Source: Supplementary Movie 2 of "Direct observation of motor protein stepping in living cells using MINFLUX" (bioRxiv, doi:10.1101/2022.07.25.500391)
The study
The authors adapt MINFLUX, which locates one fluorophore by scanning a donut-shaped laser beam around it, to follow single kinesin-1 motors in 2D and 3D, first in fixed and then in living cells.

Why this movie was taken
It belongs to the fixed-cell "motor-PAINT" experiments. U2OS cells are permeabilised and gently fixed so that microtubules are preserved; purified fly kinesin (DmKHC 1-431, C-terminal SNAP-tag labelled with JF646) and ATP are then added. The related figure panels are described as at saturating ATP. The movie is a plot of one motor's measured positions, not a camera image; microtubules are not drawn. The black line joins successive localizations; the red dot appears to mark the current position (the paper gives no key). Single panel, clock in ms at top left, running from 40 to 2148 ms in the usable frames. Scale bar 10 nm. Precision in 2D tracking is about 2 nm.

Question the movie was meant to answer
How does the position of a single kinesin change over time, both along and across its direction of travel?

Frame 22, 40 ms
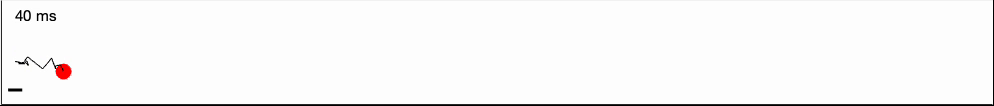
Kinesin-1 is a dimeric motor whose two heads walk hand over hand toward the plus end of a microtubule. From other work, each ATP hydrolysed shifts one head about 16 nm past its partner and moves the molecule's centre about 8 nm, one tubulin dimer, usually along a single protofilament. This truncated fly motor lacks the cargo-binding, autoinhibitory tail, so it should be constitutively active. Its JF646 dye sits at the C-terminal end of the shortened stalk, so it reports the advance of the whole dimer rather than the swing of one head. The tracks are microtubules preserved in a permeabilised U2OS cell, with ATP supplied from outside. The experiment asks how the motor advances along its track and how far it strays sideways.

The motor already appears to be walking: by 40 ms its dye has moved roughly 30 nm net, the equivalent of about four 8-nm steps. It stays within about 6 nm of its start for the first 24 ms, then gains some 25 nm in 16 ms, so a wait is followed by a quick burst. The mean of 0.8 µm/s is plausible for kinesin-1 with ample ATP, but rests on very few steps. The path also zigzags over about 10 nm across the travel direction, part of it a net sideways drift. With a precision near 2 nm, error alone could spread ten positions over about 6 nm, so stalk flexing or a change of protofilament may contribute but cannot be separated yet. Individual steps are not yet clear, and the undrawn microtubule's axis must be inferred from the run.

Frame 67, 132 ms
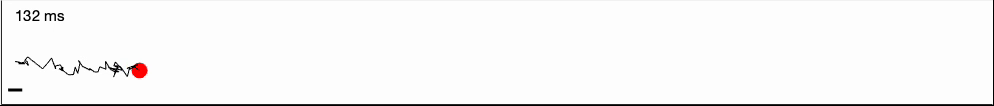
The kinesin keeps walking in the same direction, but its advance comes in bursts separated by a wait. It gains roughly 54 nm between 40 and 132 ms, equivalent to six or seven 8-nm steps, at a mean of about 0.6 µm/s. It covers about 35-40 nm by 88 ms, then makes little net progress until after 104 ms, when it resumes forward motion.

During that stall its localizations pile up in a knot, probably a dwell while the heads wait for the next step in the ATPase cycle. Because step timing is stochastic, a wait of some 20 ms need not mean an obstacle, even with ample ATP. The brief retreat of about 4 nm lies within the scatter, so it is not evidence for a backstep.

The dye still strays by about 8 nm across the track while the motor is stalled, but it scatters just as widely along the track. That symmetry means localization error could explain much of the sideways motion in this short dwell; stalk flexing may add to it. No lasting lateral shift is clear.

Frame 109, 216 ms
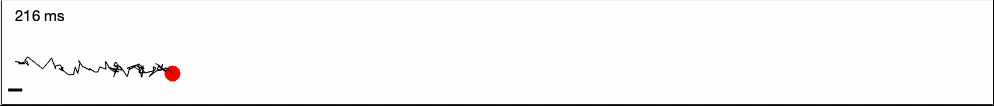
The kinesin is still stepping forward, but at about half its earlier pace. It gains roughly 24 nm in 84 ms, equivalent to about three 8-nm steps at 0.3 µm/s, against about 0.6 µm/s before.

The slowing comes from waiting between advances: it dwells for roughly 40 ms, crosses about 11 nm in one quick move soon after 160 ms, and then lingers for about another 40 ms before advancing again. These are probably dwells of the dimer on one or two tubulin dimers each, though the scatter is too large to assign each an 8-nm step. With so few steps, chance alone could produce the slower pace. Residual microtubule-associated proteins or fixation-altered tubulin could also delay the motor, but nothing here shows either.

The dye wanders over about 10 nm across the track in the first of these dwells but only about 5 nm in the second, and returns each time. That is not far beyond what measurement error would give, so it permits stalk flexing without proving it, and shows no lasting protofilament change. A short rearward excursion also recovers, so a backstep is not established. The motor remains processive, about 110 nm from its start.

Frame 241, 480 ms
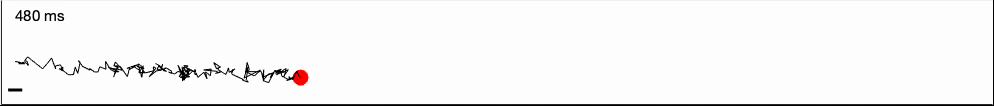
The kinesin makes its longest wait so far, then resumes walking without letting go of its track. From soon after 216 ms until about 300 ms it gains only some 15 nm, and about 70 ms of that time goes into a dense knot about 7 nm long and 12 nm across. That is probably a dwell of the dimer at a single tubulin site. In this study's tracks at saturating ATP the dwell-time constant is about 27 ms, so a single wait of this length is expected now and then in a run of many steps. An obstacle, altered tubulin or a slow-to-release head remains possible, but the pause alone does not require one.

The motor then covers about 32 nm between 348 and 404 ms, near 0.6 µm/s, so whatever held it was temporary. It slows again to about 0.35 µm/s, ending some 200 nm from its start.

Within the long dwell the dye scatters about 3 nm r.m.s. across the track but under 2 nm along it. Measurement error should not be so lopsided, so this is better evidence for the stalk swinging sideways while the heads stay put. A later sideways swing of about 14 nm is also largely recovered. A slow sideways drift over the run probably reflects the microtubule's slant, but gradual protofilament switching cannot be excluded.

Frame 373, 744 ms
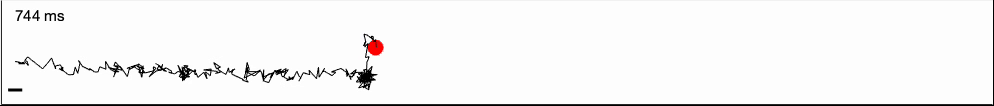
The kinesin stalls again and then shifts sideways, the first displacement in this run too large for stalk flexing alone. It first walks about 37 nm by 524 ms, near 0.8 µm/s, so stepping was not failing beforehand. It then stops about 245 nm from its start: from about 544 ms until just after 704 ms its localizations pile into a knot about 13 by 16 nm. A wait of some 160 ms is about nine times this motor's own mean step time up to then, and about six times the 27-ms dwell constant of this study's saturating-ATP tracks. That favours a roadblock, a lattice defect or a crossing microtubule, though a rare long dwell is not excluded.

The dye then crosses about 25-30 nm sideways in only some 16 ms, through a few intermediate positions, before the motor gains about 7 nm forward by 744 ms. Protofilaments lie only 5-6 nm apart, so stepping across several of them one ordinary step at a time would probably have taken far longer. Brief release and rebinding elsewhere on the same roughly 25-nm microtubule, or transfer to a neighbouring one, fits better. In purified microtubules, single kinesin-1 motors have made sideshifts of up to 26 nm, attributed to detaching and diffusing along the lattice before re-engaging (PMC11009101). In fixed neurites, abrupt shifts were read as microtubule switching (PMC11136979). Whether walking resumes here will help separate these.

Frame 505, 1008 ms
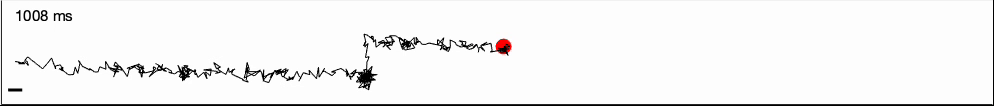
The kinesin has resumed walking on a new path beside the old one, so it came through the sideways shift still active. It gains roughly 92 nm between 744 and 1008 ms, about eleven or twelve 8-nm steps, at a mean near 0.35 µm/s, and is now some 345 nm from its start.

The new path runs nearly parallel to the old, about 26 nm aside, and in the same direction. This weakens stalk flexing or a switch to a steeply crossing microtubule. The motor probably reached distant protofilaments of the same microtubule or a neighbour of like polarity; this 2D trace cannot distinguish them. Either route could have bypassed whatever blocked it.

Stepping remains irregular: the motor gains 22 nm by 788 ms, then makes almost no net progress until about 850 ms, probably dwelling on one tubulin dimer. It then covers about 60 nm by 972 ms, near 0.5 µm/s, so its stepping is intact. Since about 972 ms it has gained almost nothing, so a new wait has begun. The dye also wanders less across this path (about 2 nm r.m.s.) than across the first (nearly 3 nm), perhaps because the stalk points differently from this side of the lattice.

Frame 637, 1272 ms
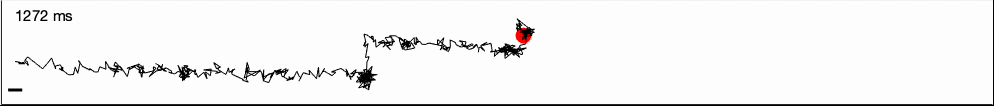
The kinesin stalls again and then makes a second large sideways move, to the same side as the first, gaining only about 14 nm forward in 264 ms (roughly 0.05 µm/s). Until after 1096 ms its localizations fill a patch about 24 nm long and 11 nm wide. That elongation suggests more than one neighbouring tubulin site, or stalk flexing along the track.

Before 1140 ms the dye moves about 13 nm sideways in a few sparse points, then settles into a new cluster. Staying there makes a protofilament shift more likely than stalk flexing. It now lies some 30-35 nm from the original path. That makes transfer to a neighbouring microtubule more plausible, but stalk reach could still fit a single 25-nm microtubule.

After 1228 ms the dye strays about 8 nm rearward and further aside, lingers, then partly returns; a backstep is possible but unproven. Two sideshifts following stalls fit obstacle bypass, though no obstacle is visible. Forward walking has not resumed.

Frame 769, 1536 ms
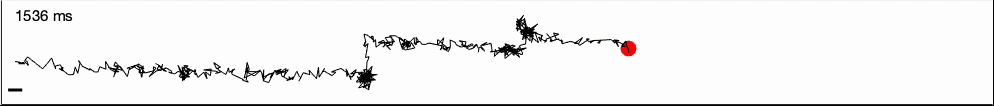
The kinesin ends its long wait and walks on, so the second stall was also reversible. Until about 1404 ms its dye stays near one site, a wait of at least 260 ms that even the 27-ms dwell constant of this study's saturating-ATP tracks makes very unlikely by chance. It makes a second sideways excursion of about 12 nm, mostly without moving rearward, from 1300 ms with a peak near 1316 ms. At about 1336 ms it swings back and at the same moment moves some 6 nm forward. This recurrence favours reversible movement, perhaps stalk swinging or a loosely held head probing neighbouring sites, and the forward move could be recovery from an earlier slip or a single step.

The motor then gains about 70 nm between 1404 and 1536 ms, roughly nine 8-nm steps at 0.5 µm/s, reaching some 435 nm from its start. Between about 1456 and 1528 ms its dye wanders unusually little sideways, within about 4 nm, perhaps because the stalk is less free to swing; the short stretch makes this tentative.

As walking resumes, about half of the earlier sideshift is lost, leaving the path only some 5-9 nm from the extrapolated second path. That fits a change of one or two protofilaments and weakens the case for a second microtubule transfer. A late 5-nm dip back may be flexing.

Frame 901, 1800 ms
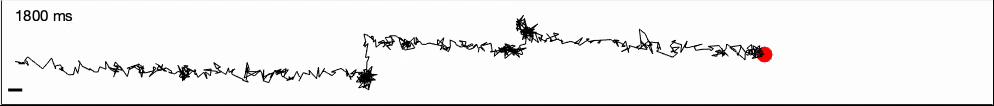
The kinesin keeps walking and then begins another slow phase, gaining about 97 nm in 264 ms (near 0.4 µm/s, about twelve 8-nm steps). It is now roughly 530 nm from its start. Most striking is a burst of about 37 nm between 1624 and 1668 ms, near 0.85 µm/s, so the earlier long stalls left no lasting damage to its stepping cycle.

Before 1580 ms the dye swings about 10 nm aside in a few sparse points and returns without the motor settling there. That favours stalk swinging or poorly determined positions over a protofilament switch. The small dip at 1536 ms also recovers, and sideways wander is wide again, near 3 nm r.m.s., so the quiet stretch just before was brief.

After 1712 ms the motor gains only about 13 nm in 88 ms, and its localizations crowd into a knot about 13 nm long and 10 nm wide. Within it the dye reaches its forward edge by about 1732 ms, drops back some 8 nm near 1748 ms, and returns by about 1760 ms. A backstep of one tubulin dimer followed by a forward step would fit, but three or four positions are too few to establish it. Such a wait could be chance or a local obstacle; unlike the two longer stalls, it has produced no lasting sideshift so far.

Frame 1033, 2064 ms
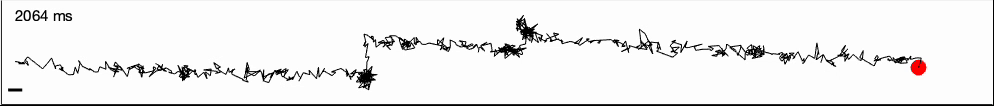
The kinesin leaves its third slow phase without changing path and keeps walking. It gains about 110 nm in 264 ms, equivalent to 13 or 14 8-nm steps at 0.4 µm/s, and is now some 640 nm from its start. After a dwell of roughly 45 ms around 1844 ms, it advances fairly steadily, covering about 70 nm from then to 1976 ms at 0.5 µm/s.

The path carries on along nearly the same line past the knot seen at 1800 ms, so that wait was probably an ordinary run of slow steps or a brief hindrance that needed no sidestep. Of the longer waits, only the two longest ended in lasting sideshifts, which fits a link between prolonged blockage and changing protofilaments, though two cases cannot establish it.

Between about 1876 and 1932 ms the dye alternates sideways by some 6 nm as the motor moves from one forward position to the next. Stalk flexing could do this, but so could the zigzag this study reports in other tracks, where every other step is displaced 3-6 nm because the dye sits asymmetrically between the two heads. Only about four positions alternate, so neither is settled. After a new crowding of localizations near 2020 ms, the motor gains only about 10 nm, and the dye ends some 6 nm aside, opposite to the earlier shifts. That is one protofilament spacing, but also within its usual wander.

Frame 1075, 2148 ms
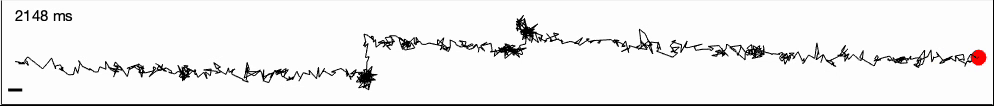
The kinesin is still walking in its last visible stretch, gaining about 43 nm in 84 ms (near 0.5 µm/s), equivalent to five or six 8-nm steps. It advances unusually evenly, roughly 7-13 nm every 12-24 ms, somewhat faster than the 27-ms dwell constant of this study's saturating-ATP tracks. Single steps still cannot be assigned with confidence, because the dye zigzags within them by up to about 10 nm across the track.

The 6-nm sideways displacement seen at 2064 ms is gone by 2080 ms, so it was probably stalk flexing or measurement scatter, and the crowding before it caused no lasting path change.

The motor has now covered about 685 nm without an evident lasting detachment, averaging about 0.32 µm/s. Its two longest stalls lower that mean; outside them it moves nearer 0.4-0.5 µm/s. Waiting, more than weakened stepping, therefore sets its overall pace. The motor remains on its track at the end, so this is a minimum run length.

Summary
Kinesin-1 turns ATP hydrolysis into alternating head movements that carry the dimer along a microtubule in steps of about 8 nm. Here a single motor, reported by a dye at the end of its stalk, advanced about 685 nm in 2.15 s without evident lasting detachment, averaging 0.32 µm/s. Bursts near 0.8 µm/s alternated with waits, so waiting, more than weakened stepping, set the pace. After a pause near 224-296 ms, the motor walked on along the same path. It stalled again for about 160 ms (544 to just after 704 ms), then crossed some 25-30 nm sideways within about 16 ms and continued on a nearly parallel path about 26 nm aside. A second long hold-up, with only about 20 nm gained from about 972 to 1404 ms, included another sideways move of about 12 nm just before 1140 ms. About half of that was lost when walking resumed, leaving an offset of roughly 5-9 nm. The motor then walked to the end with only a shorter slow phase around 1712-1800 ms. The dye's smaller sideways swings mostly reversed, reflecting a mix of stalk flexing and measurement error.

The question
The movie answers this partly. Along its track, the motor advances persistently but unevenly: the frames from 40 to 480 ms show bursts and knots, and 1800 to 2148 ms shows steadier walking. The pace fits 8-nm stepping, but the scatter does not let every step be assigned. Across the track, the dye usually strays over about 10 nm and returns; some of that is expected from a precision near 2 nm, but in the long dwells of the first path it scatters more across (about 3 nm r.m.s.) than along (under 2 nm within single dwells). Two lasting displacements stand out: the first, by 1008 ms, is large and clear; the second, by 1800 ms, is small and depends on how the path is extrapolated. Both followed long stalls, and walking resumed in the same direction. Because microtubules are not drawn and the track is 2D, protofilament switching, transfer to a neighbouring microtubule and brief rebinding cannot be separated.

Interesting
First, the two lasting sideshifts both accompanied the longest stalls, which could mean that blocked kinesin escapes by changing protofilament or microtubule. The first crossing was probably too fast for a series of ordinary sidesteps, which favours brief release and rebinding. On purified microtubules, kinesin-1 switched protofilament about once every 65 steps, sometimes by up to 26 nm (PMC11009101), while other single-motor work found that kinesin-1 usually fails to get round obstacles (PMC6783262). Confidence is low to moderate, from two events in one motor. Adding a known density of rigor kinesin or tau, imaging in 3D and mapping the microtubules would test this and distinguish the routes.

Second, during the second hold-up the dye twice moved aside (near 1256 ms and from 1300 to 1332 ms), sitting about 5 nm back for much of that time, then recovered. A loosely held head could be probing nearby sites, or the stalk may simply be swinging. Confidence is low. Labelling a head as well as the stalk would separate these.

Third, sideways wander differed between stretches: nearly 3 nm r.m.s. on the first path, about 2 nm on the second, least at about 1456-1528 ms, and wide again soon after. The stalk may be freer on some microtubule faces. Confidence is low, since sampling and localization error also matter. Comparing shorter or stiffer stalks and different ATP levels, with 3D tracking, would test it.

